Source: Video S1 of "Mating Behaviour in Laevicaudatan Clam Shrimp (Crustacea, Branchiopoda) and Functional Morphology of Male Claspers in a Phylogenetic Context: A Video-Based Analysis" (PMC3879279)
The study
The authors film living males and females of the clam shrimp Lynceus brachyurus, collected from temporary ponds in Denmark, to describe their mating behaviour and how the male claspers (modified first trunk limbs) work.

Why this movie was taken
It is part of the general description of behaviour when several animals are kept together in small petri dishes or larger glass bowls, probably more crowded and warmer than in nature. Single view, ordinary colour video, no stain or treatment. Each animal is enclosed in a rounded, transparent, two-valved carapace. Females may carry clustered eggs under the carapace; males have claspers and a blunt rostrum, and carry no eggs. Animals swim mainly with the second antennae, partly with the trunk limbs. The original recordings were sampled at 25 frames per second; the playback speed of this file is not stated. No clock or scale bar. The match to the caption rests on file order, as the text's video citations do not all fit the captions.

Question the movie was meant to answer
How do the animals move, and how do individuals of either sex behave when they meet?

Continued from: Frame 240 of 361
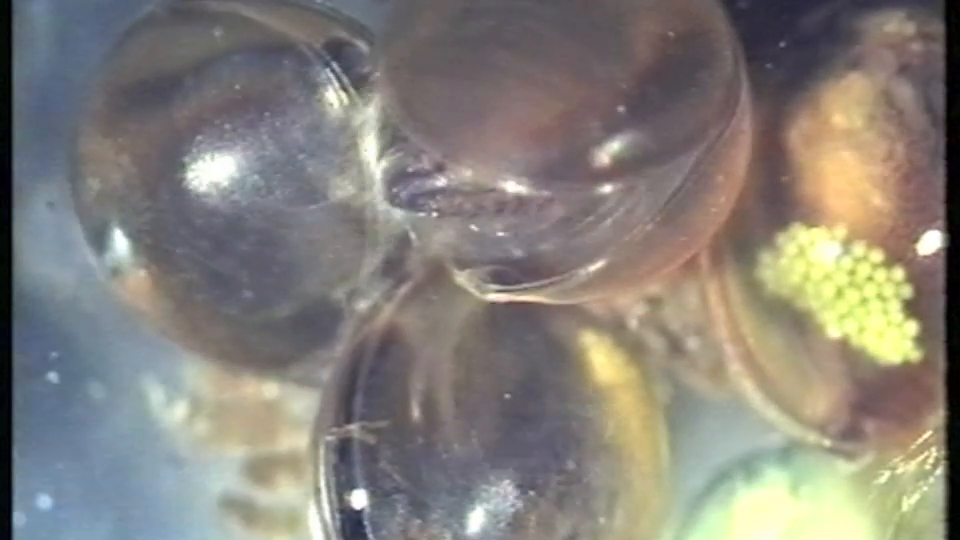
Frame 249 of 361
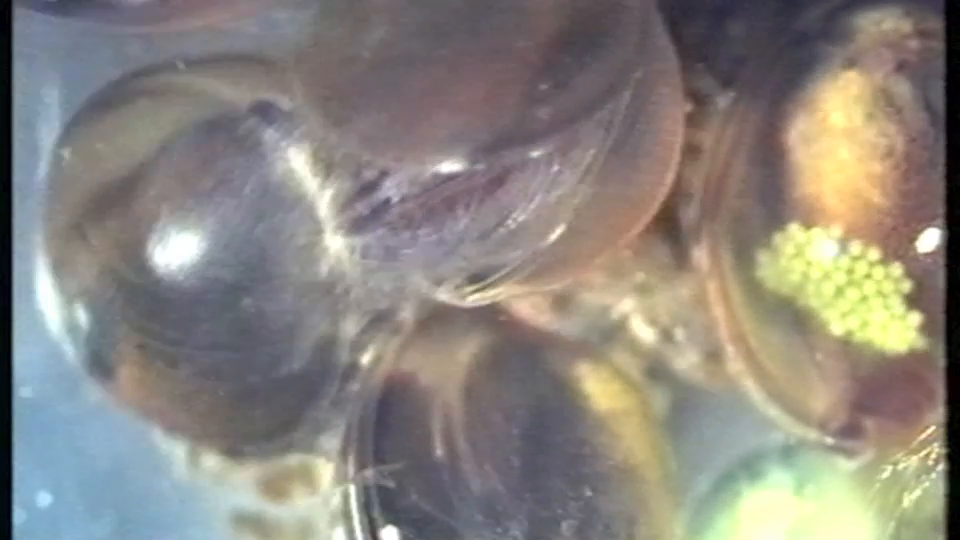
The quiet drift gives way to a sudden shove: the upper animal is driven toward the central female in the last few frames. She starts to shift away at about the same time, as expected if the push passes through contact. A reddish, rounded edge, probably another carapace, appears behind the upper animal at the end. Its arrival could supply the push, although it comes into view after the movement has begun and the upper animal's own stroke remains possible.

The newcomer creeps outward at first, then speeds up as its neighbour moves. Its gape opens further to view, and the beaded row broadens into a series of striated, fringed plates, which strengthens the trunk-limb reading. Whitish strands still bridge the two gapes, but the upper animal slides along the newcomer's head end, so persistent contact fits better than a rigid hold. No clasper is visible.

The right-hand brooder stays still, her valve margin uncovered as the newcomer leaves, and the central brood stays clustered.

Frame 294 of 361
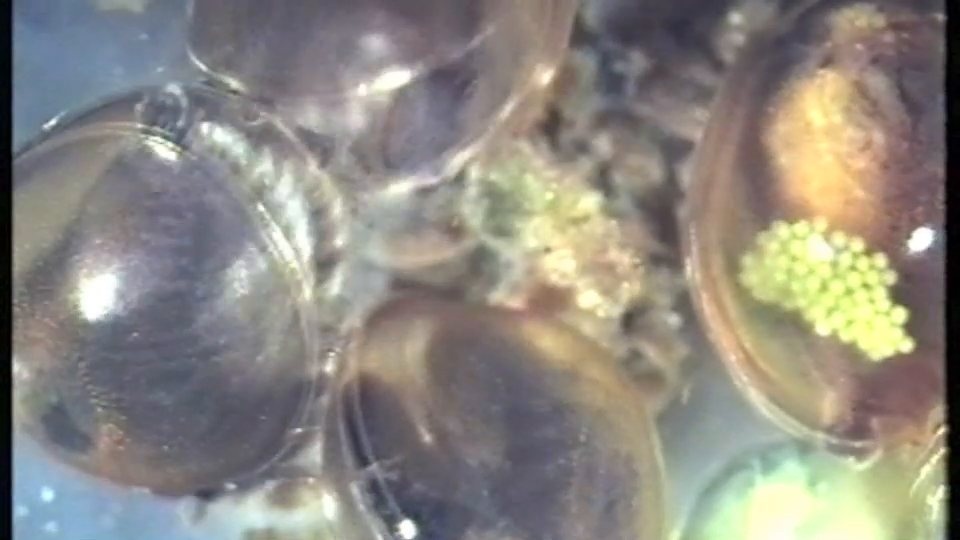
The newcomer and upper animal pull partly apart, weakening the closest candidate for mating so far. Both first swing outward together and roll, until more of the newcomer's valve covers its gape. A long near-rest follows, with the gapes meeting at one bright, strand-filled spot. A small, dark, rounded structure, possibly the head or an eye, shows inside the newcomer's gape there. The newcomer then starts to withdraw and moves fastest in the last few frames, while the upper animal stays behind and their carapaces still touch. Since the newcomer does not drag its neighbour along, a firm clasper hold is unlikely at this point, and no clasper is visible.

As the newcomer withdraws, a whitish, comb-like row swings out along the upper animal's gape within a few frames. It probably represents its own fringed trunk limbs, and so explains much of the earlier "bridge".

The central female's brood band fades almost from view, probably because she rolls. Egg loss cannot be excluded, but the greenish clump uncovered nearby is irregular, more like debris than clustered eggs. The right-hand brood remains intact.

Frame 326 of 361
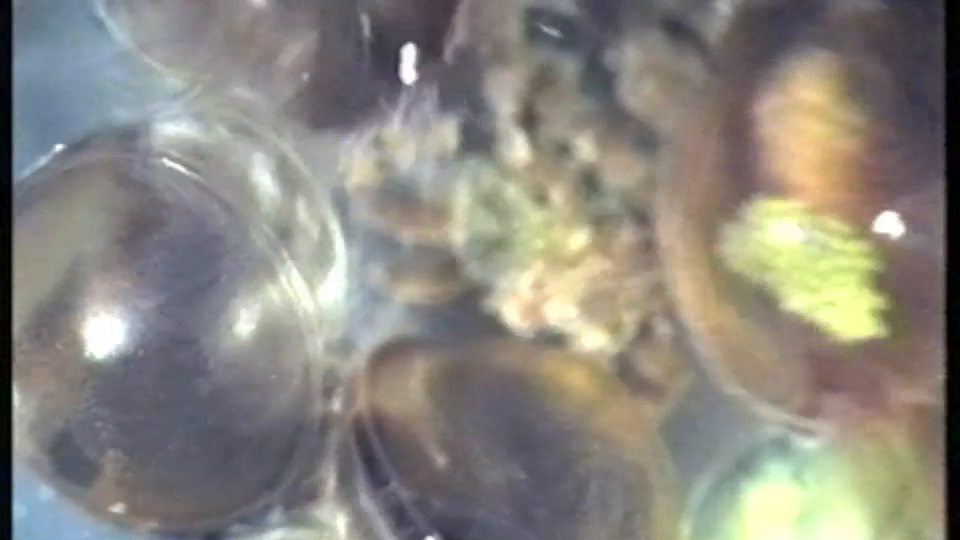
The upper animal swings its limb row out along the gape and back between nearly stationary valves, again and again, until a quick roll by the newcomer disturbs their long contact. The whitish, comb-like row disappears, exposing a smooth surface, probably the inside of the far valve, and then returns with a dark, curled structure at one end, possibly part of the head. It comes back about every 10 frames, near frames 303, 314 and 325. This rhythm supports active limb and body movement rather than passive rolling, although the cycle may be a larger body swing and not the single limb beat.

The newcomer stays against the gape, creeping away. It then rolls, showing loose strands and a pale loop-shaped structure, possibly an antenna, a clasper or a trunk-limb plate, before moving fast with fine setae trailing. Swimming strokes of the second antennae probably power this. The upper animal does not follow, and no grip is seen, so mating remains unsupported.

The central female's brood band brightens again at her carapace edge, so its fading came from her turning and at least part of the clutch is still there. In the last frames the neighbours shift in different directions, and the right-hand female's eggs blur with her motion, probably from displaced water or her own movement. Her clutch stays together.

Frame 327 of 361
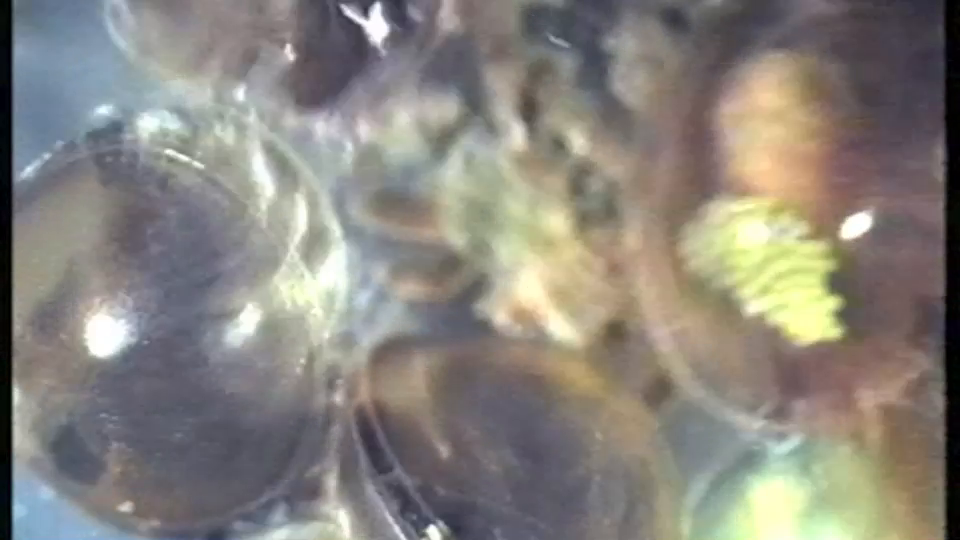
The right-hand brooder is carried bodily toward the centre of the group in a single frame, with her clutch held firmly under the carapace. Her eggs, the orange internal tissue and her valve margin shift by nearly the same distance, so this is movement of the whole animal, with at most a slight roll. The clutch now looks ridged, perhaps because rows of eggs have turned into view, although motion blur could also draw single eggs into streaks.

Loose debris between the animals smears the same way, and the animal beyond it, probably the departing newcomer, moves in that general direction too. A shared current, or a push by the brooder herself, would fit; her own antennal strokes are not visible. An orange-brown edge, probably another carapace, appears on her far side, so a push from there is also possible. The central female hardly moves, so the disturbance is uneven.

The open-gaped animal across the group keeps its carapace still while fine, bright strands spread along the gape, consistent with beating setose limbs. No clasper grip is visible.

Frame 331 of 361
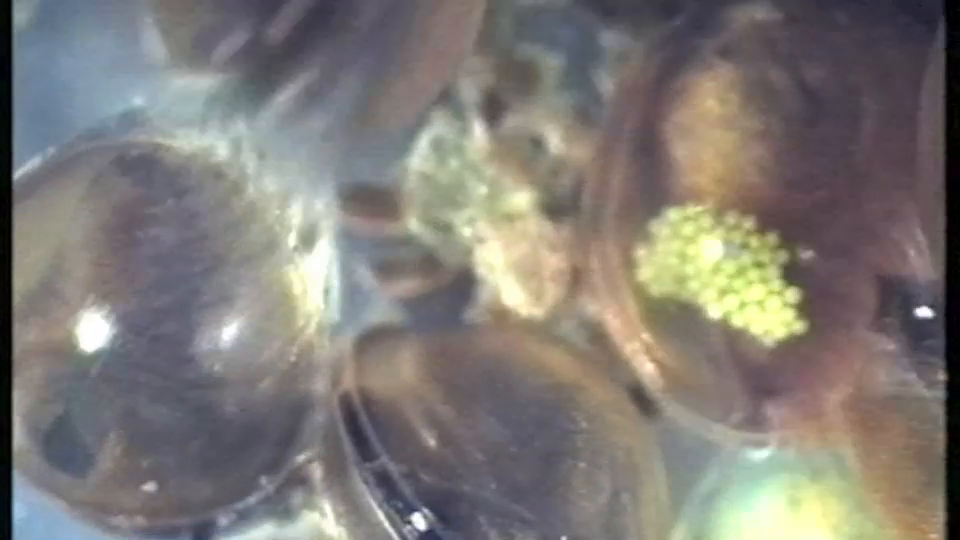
The right-hand brooder's sudden carry ends almost as soon as it began. Most of her remaining shift toward the group's centre falls in the first frame step, then she only creeps. In that same step an orange-brown neighbour closes in against her far side and then stops with her. Its dark, glossy leading part, with fine bristles, resembles the newcomer's head. A brief shove from this neighbour, damped by water and the other animals, therefore fits well, although a pulse of current or a single stroke of her own is possible. Her eggs resolve again as separate spheres in the same packed clutch, so the ridges in the last note were motion blur. Her orange tissue then narrows and dims beside the little-changed brood, probably from a slight roll or a body movement inside the valves.

The probable newcomer keeps working instead of leaving: a pale, setose fringe spreads along its edge, then a blurred flank swings inward at the end. Limb strokes probably drive this turn. The open-gaped animal stays put, its bristles blurring last, from its own beating or the neighbour's wash. No clasper grip is visible.

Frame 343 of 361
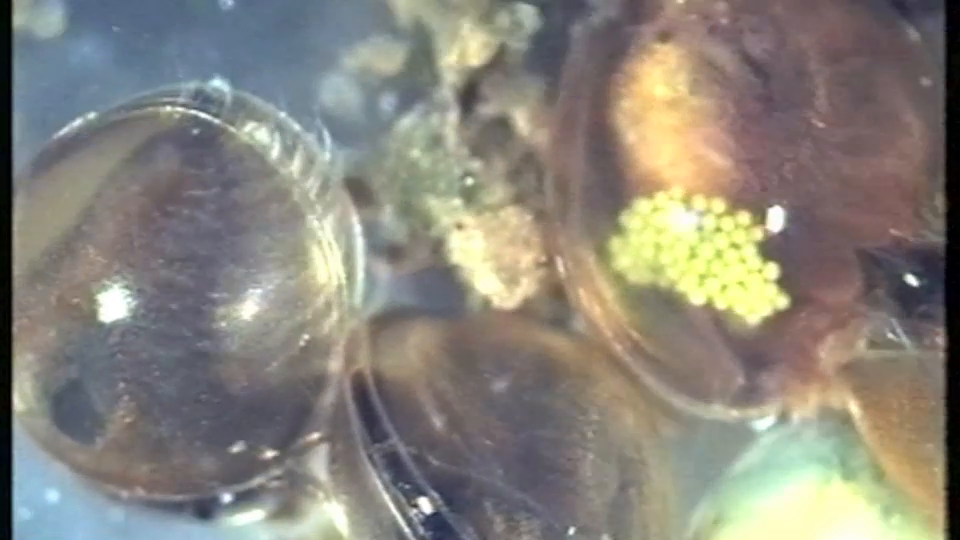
The probable newcomer finally leaves, sweeping across the open-gaped animal and out of the group by about two-thirds of the interval without stopping or seizing it. Strong antennal strokes probably drive this exit, though blur hides them. The open-gaped animal does not follow, so their long contact ends with no sign of mating.

Its departure exposes an orderly, evenly spaced row of fringed limbs or setae along the gape, inside a transparent second valve edge. The earlier bright tangle was therefore probably this animal's own limb series, blurred by motion or overlap; the valves themselves show no clear closing.

The open-gaped animal and the right-hand brooder then drift modestly toward each other, and debris moves with the brooder, as expected if water follows the swimmer out, although their own strokes could contribute. Her clutch stays packed. Her orange tissue brightens and looks fuller as the eggs brighten too, so its earlier dimming was probably partly a lighting effect rather than body movement alone.

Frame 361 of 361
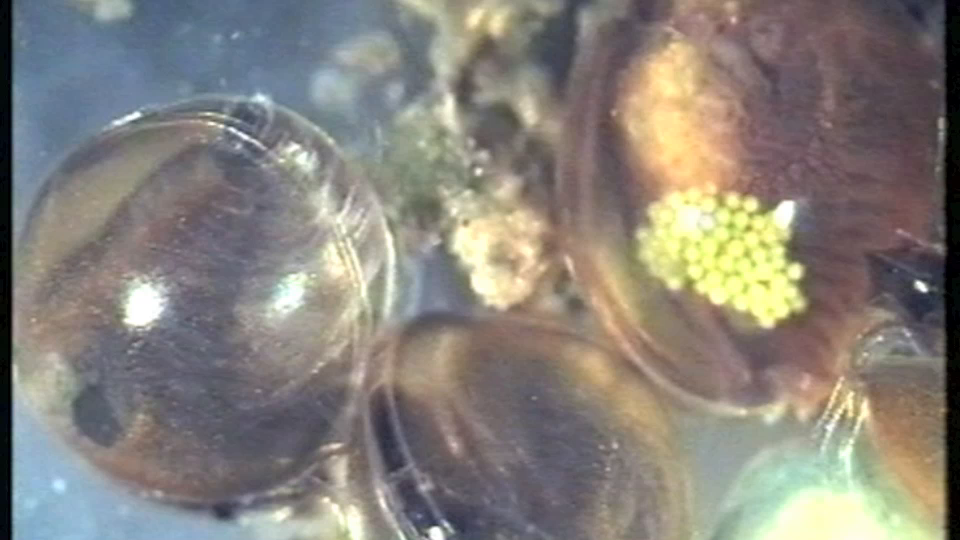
The group settles after the swimmer's exit, and the clearest action left is an antennal stroke by the orange-brown neighbour lying against the right-hand brooder. Starting just after the interval begins, a bundle of stiff, bristled strands springs from a curved stalk beside that neighbour's dark, head-like part, reaches across the brooder's flank, and swings through roughly 70 degrees in about six frames, to hang beside the neighbour's own valve. This is probably its second antenna, the main swimming limb. Yet its owner does not travel, perhaps because it is wedged or strokes only one side.

The open-gaped animal drifts slowly and steadily toward the right-hand brooder. The bright, setose row along its gape stays exposed, and its strands shift and cross a little between nearly stationary valves. The larger in-and-out swing seen earlier is not repeated, so this may be gentle trunk-limb movement, which in branchiopods moves water for feeding and gas exchange, or only turning setae.

The brooder reverses her drift toward the open-gaped animal, about half of it within the first few frames, then creeps away with her clutch still packed. Reddish ribs, probably her own trunk-limb series, become clearer behind the eggs. The animal between them drifts the same way, while the nearby brown debris clump hardly moves, so weak limb strokes, contact or uneven currents could all contribute. No clasper grip is visible, so the movie ends with crowded contact, not demonstrated mating.

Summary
*Lynceus* lives inside a hinged carapace: the second antennae drive most swimming, while setose trunk limbs beat between the valves, and females brood clustered eggs there. Two brooding females stayed in a crowded group while others passed through. A third brooding female swam off in the first dozen frames, and a pale swimmer crossed the central female and upper animal by frame 59 without stopping. A newcomer without visible eggs wedged in (frames 60–72), rolled over the central female (121–130) and lingered against the upper animal until about frame 326. It probably made the final exit before frame 343. A pale visitor surged between the brooders and dropped back (about 195–203), displacing most of the cluster together. Neighbours shifted mostly as if pushed by contact or water, though their own strokes could contribute. The right-hand clutch stayed packed. The central brood narrowed and widened as its carrier rolled, almost vanished by frame 290 and showed again at about 300–326, so at least part of it was still held then. The upper animal swung its limb row in and out about every 10 frames (294–325).

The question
The movie answers this partly. It shows short, fast passes (46–59, 195–203, 326–343), wedging and rolling in contact (60–130), and near-rest with rhythmic limb movement (294–325). Blur hides the antennae of the fast swimmers, so their power strokes are inferred; one probable antennal stroke is seen in an animal that stays in place (344–352). When animals met, they pushed, slid and parted; none clearly pursued or seized another. In the study's second video a male holds the female's carapace margin in his own gape and the pair stay joined there as they turn. No such lasting joint was clear here: the longest contact, roughly frames 66–326, shifted, partly separated and ended without the upper animal following. Only the brooders can be sexed, by their eggs; no clasper or blunt rostrum was resolved on the others. The pale, greenish swimmers resemble the male of that second video in colour and showed no clear eggs, so they may be males, but colour is weak evidence. The movie therefore cannot compare male and female behaviour, and the absence of visible clasping does not show that males ignored females.

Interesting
The right-hand clutch kept its packing through collisions and a sudden carry (326–331). Laevicaudatans have abdominal plates, the laminae abdominalis, that support the egg clusters [PMC9955068]; these probably hold the clutch here, but adhesion between eggs or simple shelter by the valves could add to it. I am confident of the stability, not the cause. Electron microscopy of the clutch's attachment, plus gentle mechanical agitation, would test this.

The open-gaped animal was bumped repeatedly without its valves clearly closing, and its limb row kept swinging while the newcomer lay against it (294–319). Familiar contact may fall below the threshold for adductor closure, perhaps sparing feeding and gas exchange. Confidence is moderate, since rolling can hide small closures. Calibrated touches, with high-speed filming of gape and limb rate, would test it.

The right-hand brooder carries a large orange mass beside her eggs. It could be ovary ripening the next clutch, which would imply overlapping reproduction, or digestive tissue or gut contents. The pale swimmers carry similar paired orange patches; if they are males, ovary becomes less likely. The mass is clear, but its identity is a guess. Histology with yolk staining, and following single females through successive clutches, would decide.

